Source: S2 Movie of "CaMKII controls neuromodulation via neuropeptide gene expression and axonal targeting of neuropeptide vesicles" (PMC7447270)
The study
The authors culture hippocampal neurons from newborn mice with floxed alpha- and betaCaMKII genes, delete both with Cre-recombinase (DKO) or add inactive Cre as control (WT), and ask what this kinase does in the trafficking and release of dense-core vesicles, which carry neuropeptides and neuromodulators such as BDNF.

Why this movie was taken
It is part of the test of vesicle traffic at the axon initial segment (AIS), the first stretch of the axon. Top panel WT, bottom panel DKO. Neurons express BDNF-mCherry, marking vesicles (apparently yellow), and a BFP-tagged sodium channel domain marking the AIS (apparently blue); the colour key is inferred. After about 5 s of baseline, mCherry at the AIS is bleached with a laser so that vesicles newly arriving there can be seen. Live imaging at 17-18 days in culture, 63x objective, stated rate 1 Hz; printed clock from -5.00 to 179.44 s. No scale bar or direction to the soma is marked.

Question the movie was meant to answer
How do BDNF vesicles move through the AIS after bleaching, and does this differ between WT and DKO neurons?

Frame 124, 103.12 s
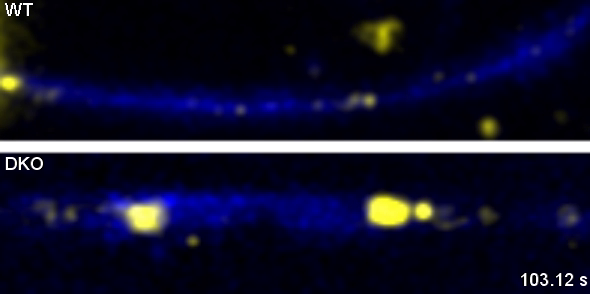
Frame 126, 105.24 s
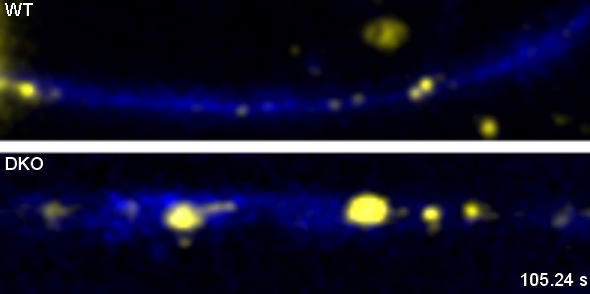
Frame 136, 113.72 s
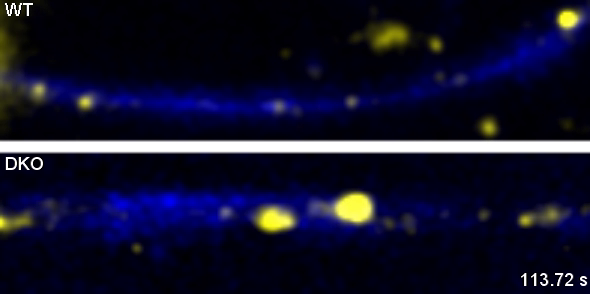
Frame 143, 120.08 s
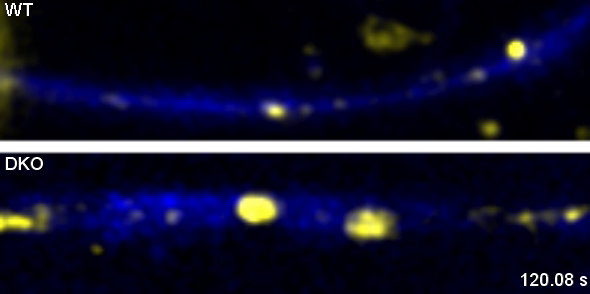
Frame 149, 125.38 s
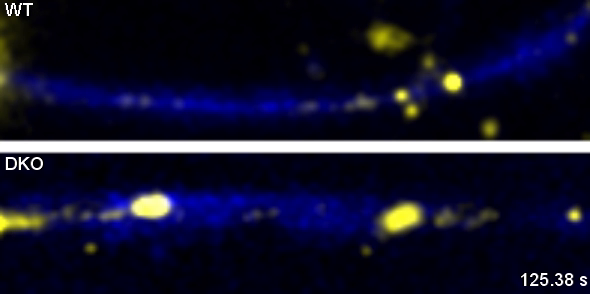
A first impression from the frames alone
A large body creeps while facing opposing large cargo, then runs several-fold faster once past it. Seen: the body coming from the end opposite the loaded one moves very little from about 103 to 116 s as the other approaches. After they overlap at about 117 s it runs fast and nearly steadily toward the loaded end. Rough by-eye positions on the contact sheets suggest several-fold acceleration. The two keep slightly different lateral lanes while passing. The other body does not accelerate immediately, so release is one-sided. Inference: oversized cargo may feel steric or hydrodynamic drag from opposing cargo in a confined axon, with motor force building until the obstacle clears. The notes describe the passing but not the coupling between passage and speed. A position-dependent slow zone could give the same pattern.

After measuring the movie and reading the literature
Stalled axon cargo restarts as another passes
In one axon a large cargo that had almost stopped began running again just as another large cargo slid past it, but it had slowed long before the other came near, so this single event does not show that oncoming cargo held it back.

This movie holds one clear large-large crossing, in one DKO axon. In it one of the two bodies speeds up. The tests that the obstruction idea needs, many crossings and a measure of axon width, cannot be run here, so cause is untested.

What is seen is real. With duplicated frames removed, the leftward body creeps at 1.3 px/s from 106 to 115 s, then runs at about 20 px/s from 117 s. Two-body fits put the restart between 115.8 and 116.9 s, as centres close from 53 to 12 px. It starts as the bodies meet, not after the way is clear. They keep separate lateral lanes.

The rest of the track does not fit obstruction. The body entered at 19 px/s, so the later run is a return to its own speed. It began slowing with the other about 420 px away, nearly stopped at 280-220 px, and ran briefly while still facing it. The oncoming body kept 17 px/s through the overlap, then slowed to 2.6 px/s at x 369-377, between the first body's two stops. Later it ran at 24 px/s. A third body stopped for about 13 s and reversed with no large opponent, although faint small material lay ahead.

Several measurements count against my own reading. Four-fold restarts are rare: two in 174 s of tracking across four bodies, one of them at this crossing; the WT body had none. Using two-fold speed-ups, one of ten is at the crossing. The chance of coincidence is therefore roughly 2-16%, and the event was picked because it looked striking. A fixed slow zone is ruled out, because small vesicles did not dwell at 325-425 px before 85 s. Their later dwelling at 325-375 px mostly vanishes when the third body's tail is masked; it remains at 375-425 px. A local obstacle is possible, but not shown.

Two printed crossings were read by eye. In Fig 4B DKO one body accelerates through the crossing, starting before contact, with both bodies slower on the soma side. In the Fig 4E dendrite there is no obvious change. S3 gave no test. The paper plots pausing but not encounters. The nearest paper opened, PMC10645962, shows a head-on collision turning a cargo round outside axons.

I judge ordinary stop-and-go motion with a coincident or locally favoured restart most likely (about 60%). Obstruction and contact-triggered restart each stay near 12-15%. The claim reaches no further than this one crossing.

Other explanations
1. Facing-body obstruction then release (first reader), ~15%. For: restart within a frame of contact; separate lanes; rarity of 4-fold restarts. C begins to leave the left edge as L passes, weakly, because bright material also dwells there at 10-33, 68-87 and 110-133 s. Against: slowing at ~420 px gap, a run while still facing B, and a start before the way was clear. In Fig 4B the stall precedes the crossing, acceleration starts before contact, and both bodies are slower on the soma side, which position would also give (by eye).
2. Contact-triggered restart (nudge, handover of track or tether), ~15%. For: timing; B slows ~3 s after. Against: one event, 1.06 s sampling, no repeat.
3. Long-range hydrodynamic drag, ~3%. Against: needs reach of hundreds of pixels, and L ran again as B approached.
4. Temporary local obstacle or track defect at 350-400 px: counted within the best explanation. For: L's two stops and B's slow site cluster there. Against: no small-vesicle dwelling there before 85 s, and most of the later signal at 325-375 is C's tail.
5. Artefact, ~3%: duplicated frames removed; merged-centroid error excluded by two-body fits; blue image nearly unchanged, no separate registration done.
6. Identity swap at overlap, <5%: lanes persist, and both bodies would have to reverse.

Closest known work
Nearest opened: PMC10645962 (passages): a cargo in non-axonal cytoplasm changes direction on head-on collision with an opposite-moving cargo. Same: encounter alters motion. Differs: not an axon, reversal rather than restart.
PMC6823667 (review, passages): stationary cargo and actin-rich regions stall moving cargo; large organelles slow with size and thinner axons. Differs: no two-moving-body speed record in the passages read.
PMC13131547 (preprint, passages): simulated anterograde-retrograde mitochondrial collisions and jams. Same idea, model only.
PMC9718525 (passages): NPY organelles pass LAMP1/RAB7 organelles in axons in vivo; no coupling reported in the passages read.
PMC7105375 (passages): axon diameter control; no encounters in passages read.
PMC4695265 (Che et al. 2016, cargos slow when crossing stationary organelles): closest by title, NOT openable.
Left as new: only one recorded coincidence of restart with passage in a mouse hippocampal AIS; no new mechanism.

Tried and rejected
Template tracking through the overlap jumped from L to B; replaced by blob tracks and two-body fits.
Fixed slow zone: looked supported over the whole movie, rejected on splitting by time. Temporary zone at 325-375 largely lost with wider masking of C's tail; only 375-425 keeps dwelling.
My statement that B was fastest in the overlap was wrong: it reached 23.7 px/s later.
Axon narrowing: untestable; the blue AIS label is no membrane marker, and shows no narrowing specific to the creep site.
S3: no clean large-large crossing. No micrometre scale on the movie; speeds stay in pixels.

